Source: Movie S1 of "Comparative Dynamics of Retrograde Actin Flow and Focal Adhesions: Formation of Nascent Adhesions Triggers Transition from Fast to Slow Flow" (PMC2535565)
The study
The authors film cultured fibroblasts and melanoma cells as they spread on a surface, using enhanced phase contrast and fluorescence microscopy, and examine how the actin network at the cell periphery and the cell's adhesions to the substrate behave over time.

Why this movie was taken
It is part of the basic description, with no drug treatment. It shows part of one Swiss 3T3 mouse fibroblast about 1.5 h into spreading, in a single panel. The imaging is label-free enhanced phase contrast: no fluorescent marker is used, a cell-free background image is subtracted, and the contrast is stretched so that faint density differences in the thin peripheral cytoplasm become visible. Phase-dense material looks dark. The dark linear cables are phase-dense fibers, which the paper treats as stress fibers. Images were taken every 4 s for 3 min 20 s in total. The field of view is 46 µm × 31 µm (about 0.14 µm per pixel); no scale bar or clock is visible in the frames supplied.

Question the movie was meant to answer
What movement, if any, can be seen in the cell edge, the peripheral cytoplasm and the fibers, and in which direction and how fast is it?

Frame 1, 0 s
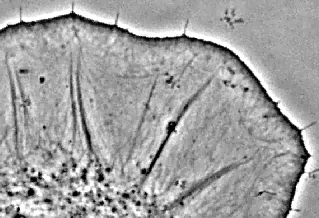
This fibroblast is well into spreading and has pushed out a thin, fan-shaped sheet of cytoplasm, roughly 15-20 µm deep, between its organelle-rich interior and its free edge. The interior is packed with phase-dense granules, probably vesicles, lysosomes and mitochondria, which are largely excluded from the thin sheet.

In spreading cells generally, actin polymerizes against the membrane at the front. Membrane resistance and myosin II pull then drive the network rearward, and integrin adhesions grip the substrate and convert part of that flow into traction. Here the margin is a dense, smoothly bowed rim carrying a few filopodia about 2 µm long, with a faintly mottled band behind it that may be the lamellipodial and outer lamellar actin network.

Several stress fibers run radially through the lamella, the longest about 20 µm. Most begin a few micrometres behind the edge, where focal adhesions would be expected, though adhesions are not identifiable without a label, and run in toward the granular zone. A dense body sits on the thickest fiber and could serve as a tracking mark, if it is attached.

One frame cannot show whether the edge is advancing or the network flowing. The test is whether the edge, mottled cytoplasm and fibers move together or at different speeds.

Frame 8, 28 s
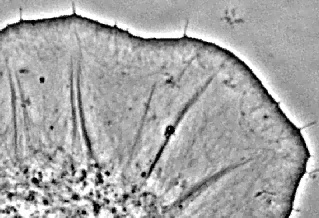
The peripheral actin network is already streaming toward the cell interior while the margin nearly holds position. Faint density in the mottled band moves inward at about 5 µm/min along most of the edge, then slows to roughly 2 µm/min about 5 µm behind it. That fits a fast lamellipodium feeding a slower lamella, as described for lamellipodial flow in general (PMC5299216). With the edge still, new actin at the margin probably replaces what flows away.

The dense body on the thickest stress fiber travels about 0.6 µm along it, at 1.2-1.5 µm/min. This is close to the speed of the lamella around it, so it is probably carried with the fiber and network, perhaps pulled by myosin II; sliding as cargo is less likely but not excluded. Debris outside the cell stays put, so stage drift is not the cause.

One filopodium shrinks to a stub by 28 s, having retracted or tilted out of focus. A granule in the lamella jumps about 1 µm sideways between 8 and 16 s while its neighbour stays still, which suggests motor transport or brief free diffusion rather than bulk flow.

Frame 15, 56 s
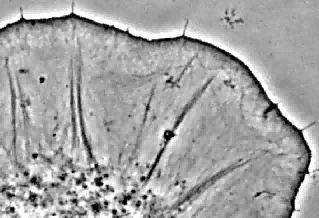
The margin is locally folding or ruffling while the actin network behind it keeps flowing inward in two zones. Between 44 and 48 s a dense knot appears on the previously smooth rim, near the filopodia at the corner, and by 52-56 s it extends about 2 µm inward, reaching a granule already there. The phase density suggests locally piled-up membrane and actin, probably a small ruffle lifting and folding back where the edge is weakly attached; a collapsing filopodium or early endocytic fold could look similar.

Elsewhere, density in the mottled band still moves inward at about 5 µm/min and slows to about 1.6 µm/min in the lamella. The dense body advances another 0.7 µm, about 1.4 µm/min, at nearly the lamella's speed, while its fiber's outer tip hardly moves. Material is therefore probably drawn inward from an anchored end and replaced there, perhaps by actin assembly at an adhesion.

A short fiber near the edge and a thin transverse strand become clearer. The strand lies where the flow slows, so arriving actin may be compacted there, although focus also affects its visibility. Apart from the knot, the margin shifts only a few tenths of a micrometre over most of its length.

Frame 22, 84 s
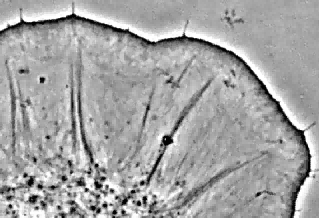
The cell is clearing its edge ruffle while rearward flow continues beneath it. The knot loses its link to the rim by about 64 s, and by 72 s the margin there is smooth and a few tenths of a micrometre further out. What remains is the granule already present at its inner end, which dims briefly at 84 s. No new vesicle travels inward, so a ruffle that flattened or broke up fits better than endocytosis. Meanwhile the shallow notch between filopodia deepens slightly, so protrusion and withdrawal are local and nearly balanced.

The lamellipodial network still flows at about 5 µm/min and the lamella at about 1.6 µm/min. The dense body moves inward by another 0.8 µm (about 1.7 µm/min), matching the lamella. Faint density along the neighbouring fiber moves inward at a similar or slightly higher speed, past a dense spot that stays put. That spot and the fixed lamellar granules, some resembling debris outside, may therefore be attached to the substrate beneath the cell; they do not show that the fiber is still.

The transverse strand noted at 56 s has faded at its old position, while faint strands of this kind drift inward at about 2 µm/min and spread, as expected if the lamella carries them away.

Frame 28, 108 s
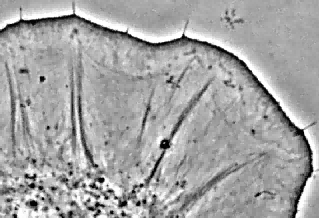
A dense knot at the rim is now caught up in the rearward flow of the peripheral actin network. It appears by 88 s at the base of the filopodium beside the notch, lengthens inward, and its detached inner fragment is about 2 µm behind the edge by 100 s before fading. Its speed, about 6 µm/min, matches the surrounding mottled band, which moves at 5-6 µm/min. It was probably a small ruffle or filopodial root carried by the flow. A separate short streak appears to one side of its path at 108 s. The notch and the slope beside it withdraw about 0.4 µm, so assembly there falls slightly short of what flow and disassembly remove.

Where the flow slows, 5-6 µm behind the edge, faint transverse strands resolve into a shallow arc between the paired fibers and the granule cluster. Flowing actin is probably slowed and compacted here, with myosin II and adhesions as likely causes. In other cells such arcs form at the lamellipodium and move toward the nucleus (PMC3718327).

The dense body advances about 0.7 µm (1.6 µm/min), the same speed as the lamella. The short fiber near the edge becomes visible farther inward, consistent with growth from its outer end or a focus change.

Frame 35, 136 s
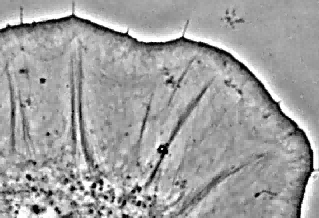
The cell is clearing a protrusion from its edge while the two-speed rearward flow continues. At the corner of the margin, a filopodium about 2 µm long shortens by 116 s and is gone by 120 s. A dense knot at its base, already present at 108 s, spreads inward, then thins by 136 s. The filopodium probably collapsed or folded back, leaving a bundle or small ruffle for the flow, about 5 µm/min here and elsewhere near the edge, to carry in or dismantle. The margin beside it advances a few tenths of a micrometre while other stretches withdraw as much, so gain and loss remain local.

The earlier streak behind the rim moves about 1 µm further inward by 116 s and fades by 120 s. The arc does not stay in place: it is carried inward at about 2 µm/min as it spreads and fades after 120 s. The boundary where flow slows therefore stays nearly fixed while the arcs formed there move on.

The dense body moves another 0.9 µm (about 2 µm/min), slightly faster than the surrounding lamella, while its fiber's outer tip stays put. That fits a fiber fed from an anchored end and drawn inward with the network; independent sliding remains possible.

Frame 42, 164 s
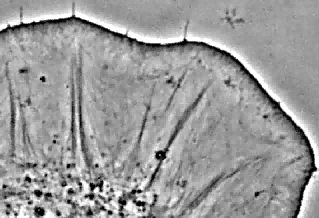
The lamella keeps carrying its fibers inward, and a short fiber near the edge is changing most clearly. Its inner end reaches farther into the cell past granules that do not move, while its outer part fades. That fits a bundle moving and growing inward, perhaps under myosin II tension, though fading alone could mimic the loss at its outer end. The dense body advances about 0.7 µm, near 1.5 µm/min, at the speed of the lamella around it, and its fiber's tip shifts little. The lamellipodium still flows at 5-6 µm/min.

The rim withdraws about 0.5 µm or more beside the filopodium at the notch and holds nearly steady elsewhere. At the corner, a radial streak appears inside the rim by 140 s, is densest at 148-156 s and is fainter at 164 s. It stays almost in place while the network flows past, so it may be anchored. Elsewhere, bundles left by retracted filopodia can seed new adhesions and stress fibers (PMC3312244), but no adhesion is visible here. The transverse arc is faintly visible at 136-144 s, and a new strand forms at the same boundary from 156 s.

In the lamella near the corner, a thread trailing from a fixed granule bends and shortens without disappearing, possibly a membrane tubule or thin mitochondrion.

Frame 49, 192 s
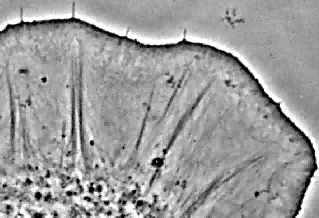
The fibroblast keeps treadmilling its peripheral actin while its margin nearly stands still. The lamellipodium flows inward at about 5.5 µm/min and the lamella at nearly 2 µm/min. The dense body speeds up, covering about 1.2 µm (roughly 2.4 µm/min) as it nears the granular zone, so pull may be stronger deeper in the cell. The outer tip of its fiber is visible further out again, which points to an anchored end fed with new actin. The short fiber extends farther inward past fixed granules. Inward growth from its outer end, carried by the flow, explains this best, although visibility contributes.

A transverse arc stands out at 168-188 s, stretching from the paired fibers to the short fiber's outer end, and blurs by 192 s. It forms at the same lamellipodium-lamella boundary as before, where arriving actin is probably compacted repeatedly before moving inward. At the rim, the filopodium beside the notch shortens by more than 1 µm, mostly after 188 s.

Beside the paired fibers, a granule moves about 1.5 µm sideways and outward after 176 s, against the inward flow, so motor transport is more likely than passive carriage.

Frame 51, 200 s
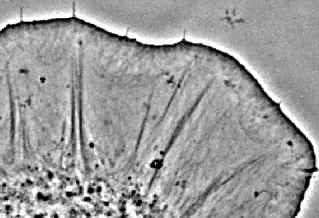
The cell ends the movie still drawing its actin network inward behind a nearly stationary margin. Flow remains about 5 µm/min in the lamellipodium and 2 µm/min in the lamella. The dense body moves another 0.3 µm (about 2 µm/min), a smaller granule beside it shifts about as far, and granules flanking the paired fibers move 0.3-0.5 µm inward. Eight seconds is short for any one granule, but all match the movement of the surrounding lamella throughout. The body is therefore most likely carried with its fiber by contraction or flow of the inner lamella rather than sliding alone. Spots that hold their place are probably attached to the substrate. Over the movie the body has travelled nearly 6 µm, averaging about 1.7 µm/min.

At the corner of the margin, a dense streak appears by 196 s, crossing the rim and reaching about 1.5 µm inward. It persists at 200 s, probably as a new actin bundle or fold near where filopodia were lost earlier.

Finer strands across the lamella at 200 s coincide with a sharper image, so they need not be new assembly.

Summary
In spreading fibroblasts generally, actin assembles at the membrane, flows rearward, and is slowed where adhesions and myosin II organize it into bundles. This cell's thin periphery shows that scheme directly, although no molecule is labelled.

Its edge nearly balances gain and loss, while the network behind it flows inward without pause in two zones. Density in the outer few micrometres moves fast, slows 3-6 µm behind the edge, and continues at about a third of the speed through the lamella. At that boundary, transverse arcs condense repeatedly (clearest at 96-120 s and 168-188 s) and are then carried inward. Small ruffles and filopodia collapse at the rim (44-84 s, 108-136 s), and one knot is swept in with the flow (88-100 s).

Fibers move with the lamella. The dense body on the thickest one covers nearly 6 µm while the fiber's outer tip shifts by about 1 µm or less, so the segment between them lengthens from about 10 to 14-15 µm. The fiber is probably fed with actin at an anchored end. Spots that hold still, including one on the neighbouring fiber, are passed by moving density and are probably on the substrate.

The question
The edge moves slowly and locally in both directions, about 0.2 µm/min net on average: the notch and the slope beside it withdraw 1-1.3 µm, while the corner gains about 1 µm and the margin just below it up to 2 µm. The outer 3 µm of the network flows inward at 5-6 µm/min. The lamella flows inward at about 1.6 µm/min (roughly 1-2.4 depending on place). Density along the fibers moves inward at about 1-2.3 µm/min. The dense body averages 1.7 µm/min, rising from about 1.5 to 2.4 as it goes deeper. Fibers and lamella thus move together, and both are slower than the lamellipodium. Sliding of the body is not excluded, but its match with the lamella makes it unlikely.

The cause is not visible here. In another movie of this study, lamella flow of 1.1-1.5 µm/min falls to 0.7 or less after a Rho-kinase inhibitor, supporting myosin II as the lamella's motor. In Swiss 3T3 lamellipodia, retrograde transport of surface beads depends mainly on actin turnover (PMC5299216).

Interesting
The short fiber near the edge lengthens from about 4 to 9 µm, its inner end advancing at roughly 2 µm/min, the speed of the lamella. This could be a young stress fiber growing from an adhesion as flow draws it in. Confidence is moderate, because focus affects its visibility. Photobleached marks on labelled actin, imaged with paxillin, would test it.

The filopodium at the apex lasts all 200 s and lines up with the paired fibers, and two others also last, while both filopodia at the corner are lost or reduced to a stub by 164 s. Filopodial roots linked to fibers and adhesions may be stabilized. Confidence is low, with so few examples. Comparing lifetimes of filopodia with and without labelled adhesions at their roots would test it.

The flow slows at nearly the same place beside the notch even as the edge there withdraws, so the lamellipodium narrows by nearly 1 µm. The boundary is level with nearby fibers' outer ends, so adhesions rather than distance from the edge may set where actin is slowed and compacted into arcs. Confidence is moderate. Imaging actin, myosin II and vinculin together, then adding blebbistatin, would separate anchorage from contraction.

